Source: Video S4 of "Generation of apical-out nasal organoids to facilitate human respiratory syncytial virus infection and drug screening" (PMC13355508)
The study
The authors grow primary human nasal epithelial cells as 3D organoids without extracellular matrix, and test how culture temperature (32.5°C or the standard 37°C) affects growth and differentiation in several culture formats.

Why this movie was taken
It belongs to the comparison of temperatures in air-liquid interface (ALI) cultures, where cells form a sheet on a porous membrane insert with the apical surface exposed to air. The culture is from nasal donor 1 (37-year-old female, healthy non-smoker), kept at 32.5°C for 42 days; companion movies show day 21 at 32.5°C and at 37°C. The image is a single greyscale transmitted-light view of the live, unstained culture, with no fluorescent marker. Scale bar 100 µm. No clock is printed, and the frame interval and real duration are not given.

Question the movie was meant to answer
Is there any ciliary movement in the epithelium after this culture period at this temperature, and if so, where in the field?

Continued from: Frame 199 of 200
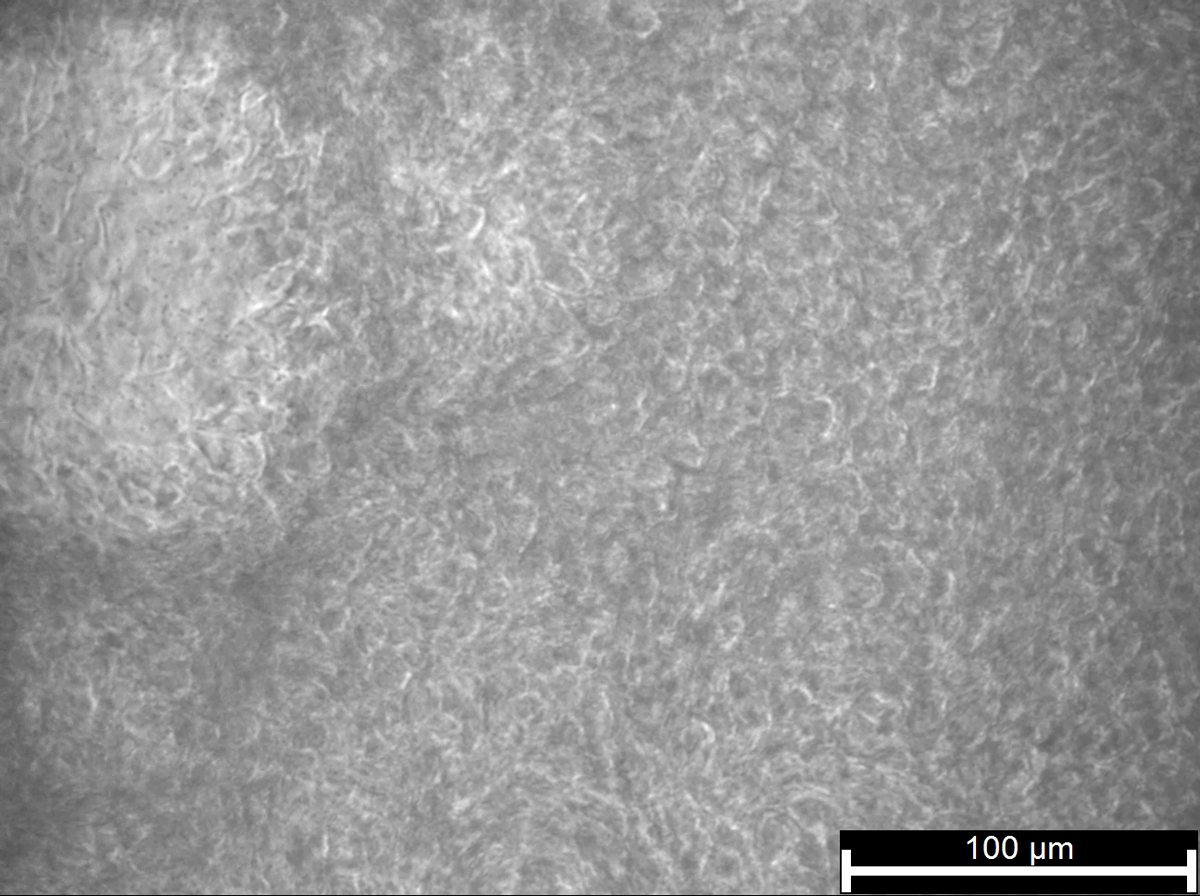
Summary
A nasal ALI epithelium normally clears mucus by division of labour: basal cells renew the sheet, secretory cells release mucus, and multiciliated cells move it with dynein-driven strokes. After 42 days at 32.5°C this culture is a continuous, packed sheet with working ciliated cells. Their cell bodies stay fixed while their surfaces brighten and dim rhythmically from the first frames to the last. The strongest cluster lies beside the bright crescent and cycles about every eight frames. A single cell about 90 µm away cycles about every ten, and weaker sites in the middle and far side of the field about every twelve. The stable, different rates show that the patches are not locked together across the sheet. No mucus is seen to be carried, so clearance is not shown.

Beyond the dark band, a U-shaped edge slowly straightens and then kinks without returning, probably mucus or a loose cell. Elsewhere the outlines hold, apart from a shared drift of less than half a micron and two small jolts of the whole field near frames 91 and 181. Most frames are repeated pairs, giving about 100 separate images.

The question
Yes, there is ciliary movement. Rhythmic flicker occurs over about a third of the field and disappears as a rhythm when the images are put in random order. It covers most of the second bright area around the crescent (about three quarters) and much of the upper middle and far side (about 60%), is patchy along the border of the smooth brighter patch, and is sparse toward the lower edge (about 12%) and inside that patch (about 5%). Frames 149, 153 and 157 show one strong dark-bright-dark swing beside the crescent; frames 97, 107 and 117 show successive peaks in the outlying cell. The rhythm is too local, and its rates too varied, for lamp flicker or vibration. The share depends on the threshold and focus, so quiet areas need not lack cilia. In other nasal cultures the active area ranged from 0-30% in one study to 17-85% in another, partly because of software (PMC12193728).

The beat frequency cannot be given without the true image rate, and sparse sampling could disguise faster beating. Two companion ALI movies differ widely: one has rhythm in a single small patch, the other over most of the field. Their files do not carry the temperature, and one field each would not separate temperature from sampling.

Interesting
1. Different cells keep different beat rates, about 1.5-fold apart. This could reflect differing maturity, mucus load or weak coupling between patches. Confidence in the differences is high, in the cause low. High-speed imaging with a known rate, before and after an apical wash, with tracer beads for flow, would test it.

2. The smooth brighter patch, with fine dark dots, is almost without beating. It may be thinner or non-ciliated, or the focus there may lie near the membrane so cilia above are missed. Confidence in the contrast is high, in its cause low. Imaging at several focal heights, then KRT5, FOXJ1 and acetylated tubulin staining, would separate these.

3. The slowly reshaping edge beyond the dark band may be a mucus strand or a loose cell worked by cilia. Confidence that it changes is high, in its identity low. MUC5AC and cleaved caspase-3 staining of the same spot would help.

